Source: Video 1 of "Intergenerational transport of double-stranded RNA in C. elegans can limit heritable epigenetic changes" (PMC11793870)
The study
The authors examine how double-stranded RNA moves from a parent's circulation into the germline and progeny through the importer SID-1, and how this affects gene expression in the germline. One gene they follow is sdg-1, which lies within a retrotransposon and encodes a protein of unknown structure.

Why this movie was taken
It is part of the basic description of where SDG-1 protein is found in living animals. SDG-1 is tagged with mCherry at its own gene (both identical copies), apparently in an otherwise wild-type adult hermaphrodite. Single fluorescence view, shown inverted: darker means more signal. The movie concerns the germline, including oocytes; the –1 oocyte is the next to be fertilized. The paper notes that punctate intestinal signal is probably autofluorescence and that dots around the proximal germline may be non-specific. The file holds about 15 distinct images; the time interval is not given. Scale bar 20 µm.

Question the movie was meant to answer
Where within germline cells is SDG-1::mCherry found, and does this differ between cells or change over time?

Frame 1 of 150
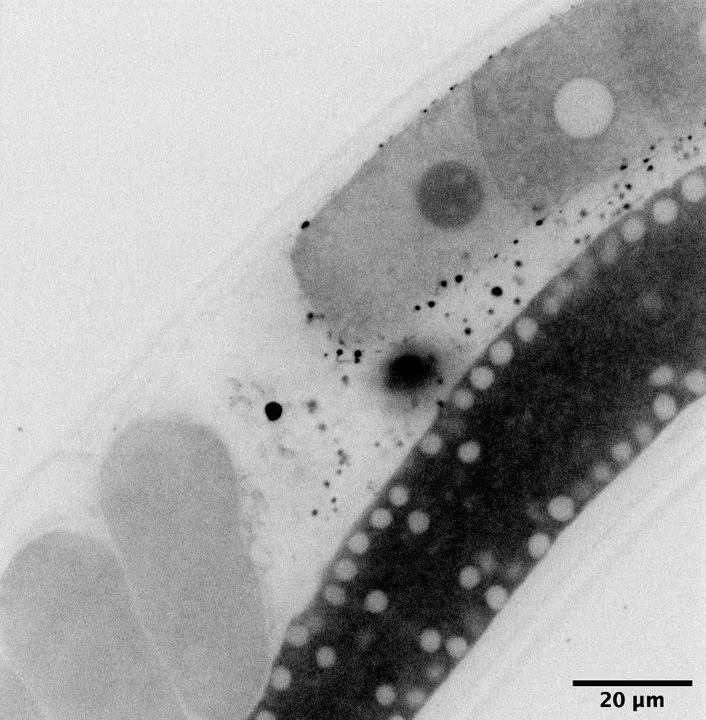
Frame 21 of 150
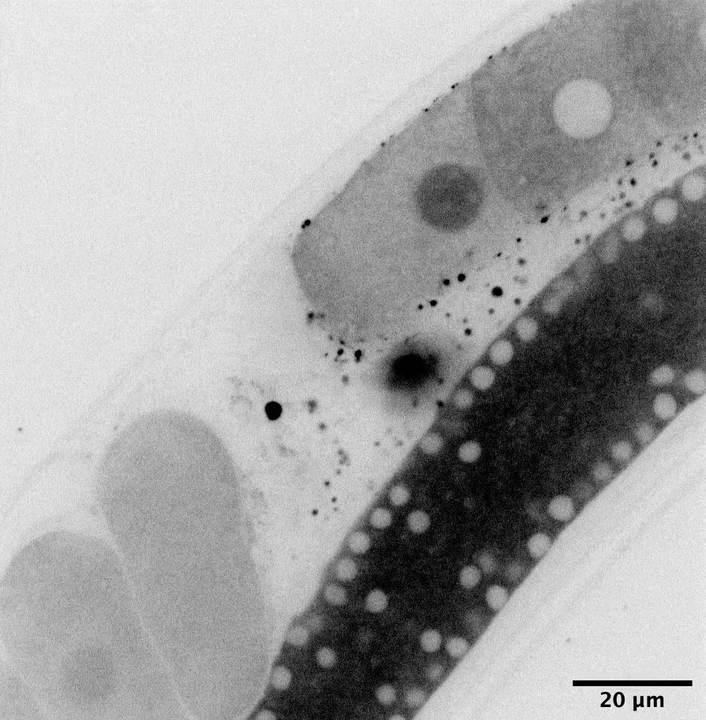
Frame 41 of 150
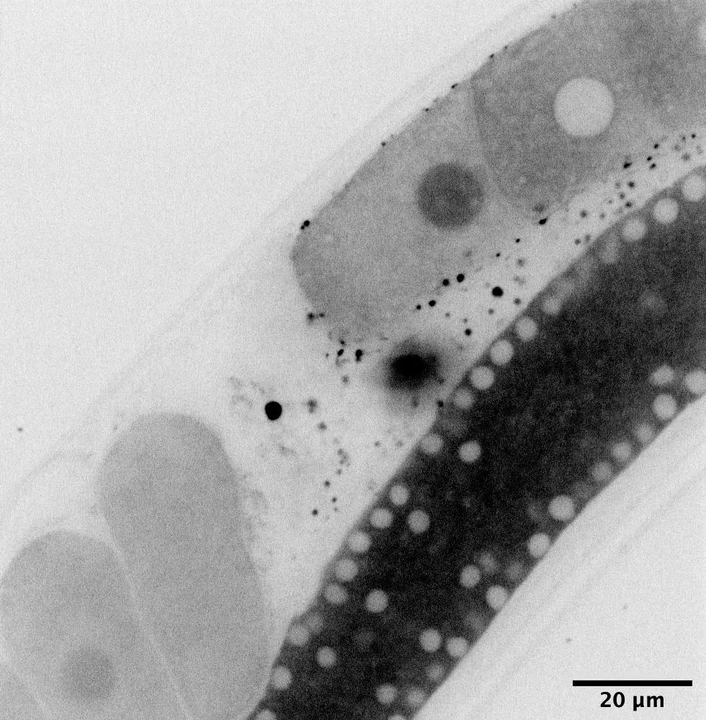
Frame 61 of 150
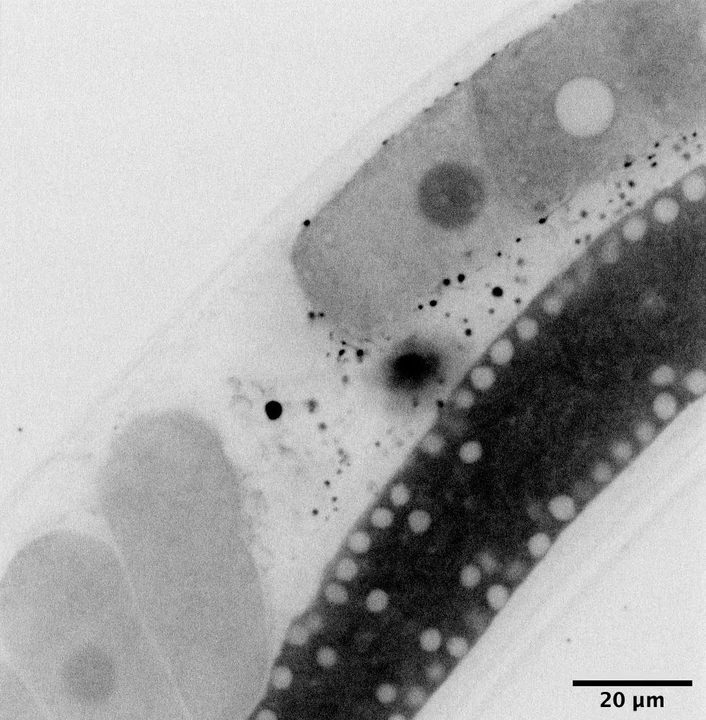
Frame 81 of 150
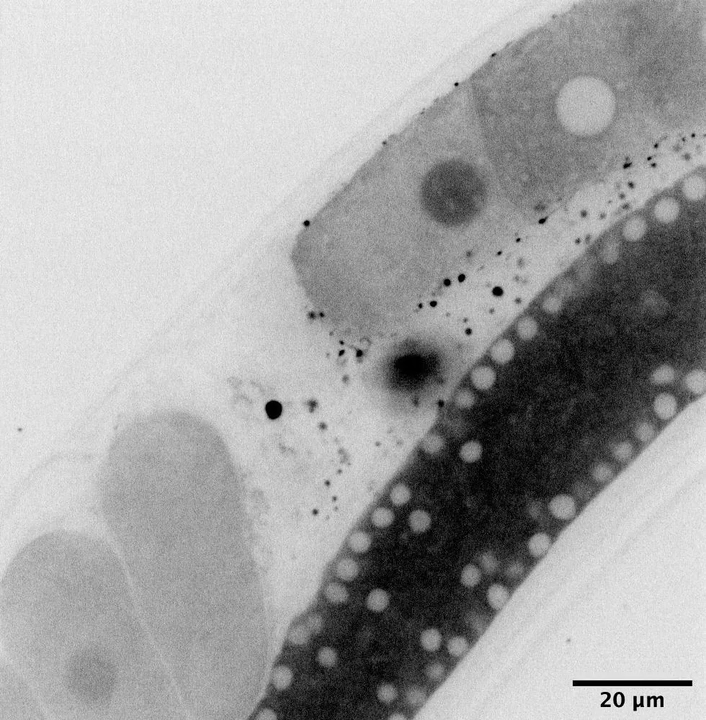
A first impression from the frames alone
SDG-1::mCherry enters and then partly leaves one embryonic nucleus during the movie. Seen: at frame 1 this embryo has almost no distinguishable nucleus. By frame 13 a round nucleus stands out, it is strongest around frames 41-81, and it is fainter and smaller at 121-141. The neighbouring embryo stays diffuse. This is the only complete gain-and-loss in the file, so it is the direct evidence that nuclear localization is dynamic. Inference: a nucleus entering division becomes permeable, cytoplasmic SDG-1 fills the space, and the space is later lost. The starting state is near equality with the cytoplasm, not clear exclusion, so the movie may begin partway through entry. Drift through focus could contribute, especially to the later shrinkage.

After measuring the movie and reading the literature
A tagged protein briefly fills an embryo's nucleus
In one worm embryo a fluorescently tagged protein builds up inside a nucleus to about 1.5 times the level around it and then fades by a third, matching what the paper already reports for embryos in its other movies, although slow focus drift may explain part of the fading.

A cell that divides opens its nucleus, and proteins kept outside can cross. The first reader saw SDG-1::mCherry enter and partly leave one embryonic nucleus. In the pixels that is right for 1 nucleus in 1 of 2 embryos: contrast climbs from about 6 to 26 grey levels, holds, then falls to 17, and the nucleus/cytoplasm ratio goes 1.12, 1.47, 1.31. Places without a nucleus vary by at most 3 grey levels.

The cause could not be tested here: there is no envelope or chromosome marker, no z-stack and no time interval found. The gain is hard to explain by focus, because the outline does not grow as it darkens and the oocyte nuclei in the same images do not follow. The loss is less secure. Nuclear area in this embryo and in the –1 oocyte shrinks together (r=0.94), and gut droplets change steadily in size, so slow focus drift is probable. It should not cost 35% of contrast when radius falls only 11%, and the control nuclei keep their contrast, so I put real redistribution at about 70% for the loss.

The other three movies add five nuclei that change from excluded to above cytoplasm. In the Video 2 zygote this happens as the paired pronuclei vanish: 0.65, 1.01, 1.27, with null sites at 0.96-1.16. Two nuclei of one Video 3 embryo switch together, and in Video 4 one nucleus reaches 1.22 while its sister stays near 0.58. A return to clear exclusion was followed in only 1 of 6. Two further Video 3 nuclei merely fade from 0.58-0.60 to 0.77-0.79, which could be early entry or defocus.

Opening at mitosis is the best reading of the gain (about 85%). Simple filling, however, stops at equality. In C. elegans oocytes, tetrameric GFP and tubulin concentrate in the opened nucleus, and dextran gathers in embryonic spindle regions. SDG-1::mCherry, about 64 kDa, may behave likewise, but its enrichment exceeds the oocyte values and its charge is untested; binding to the spindle remains possible.

The source paper already reports entry followed by exclusion in early divisions, tied to envelope breakdown, and Fig. 7D shows this field without discussing this nucleus. What is left is one extra example with a ratio. One caution may be useful: 34-36 kDa proteins enter closed oocyte nuclei, so mCherry alone is not a size-matched control for regulated entry.

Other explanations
FOCUS DRIFT. As cause of the gain: about 5%; contrast rises fourfold while area falls slightly (75 to 66 µm²), and the controls do not follow. As main cause of the loss: about 25%; shared nuclear shrinkage (r=0.94, 0.93) and droplet area 134 to 242 px support it, but 11% less radius would be expected to cost about 11% of contrast, not 35%, and the edge sharpens (about 3 to 2.4 px).
BLEACHING: <2%; neighbour falls 3% and the –1 oocyte does not lose contrast.
PLAYBACK OR ENCODING: <1%; holds of 10 frames only.
REGULATED IMPORT THROUGH A CLOSED ENVELOPE: about 8%; would give enrichment, but Video 2's zygote shows passage through equality as pronuclei vanish. Untested in this nucleus.
SPECIFIC BINDING TO SPINDLE OR CHROMATIN AFTER OPENING, as main cause of the excess: about 35%. A later preprint reports SDG-1::mCherry at what appear to be microtubules; here the signal is a filled disc without spindle shape.

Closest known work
NEAREST: PMC11793870 (source, opened): same protein, same entry then exclusion in embryos, same envelope-breakdown explanation. Left as new: one more nucleus and a measured ratio only.
PMC13277809 (same group's later preprint, passages read): exclusion from non-dividing nuclei until breakdown, about 64 kDa fusion, mCherry alone persistently enriched in pronuclei, microtubule-like signal.
PMC11222656 (opened; preprint PMC11042349 also): in oocytes, tetrameric GFP and tubulin are excluded, then concentrate in the opened nucleus; 34-36 kDa HALO/GFP are nuclear beforehand and HALO evens out afterwards; charge matters. Different proteins, meiosis. It cites Hayashi 2012 for about twofold tubulin in mitotic embryos (not opened).
PMC9273622 (opened): dynein regulators and dextran gather in the embryonic spindle region around breakdown, with argument for specificity.
PMC10355831 (opened): pore disassembly makes zygote pronuclei permeable; no SDG-1.

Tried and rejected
Bleaching and playback artefacts: rejected. Focus drift: rejected for the gain, not fully for the loss. First disc search hit its radius limit and underestimated contrast. My earlier use of shrinkage and angular shape as evidence for mitosis is withdrawn, because the –1 oocyte nucleus shrinks in step. Late Video 2 zygote values (1.11-1.13, images 12-13) are withdrawn as enrichment, because null sites reach 1.16. The fixed-window check of the Video 2 next embryo includes the embryo edge and is weak for the peak. 'Only complete gain-and-loss': the loss is partial. Embryo stage and time constant in minutes: not determinable.

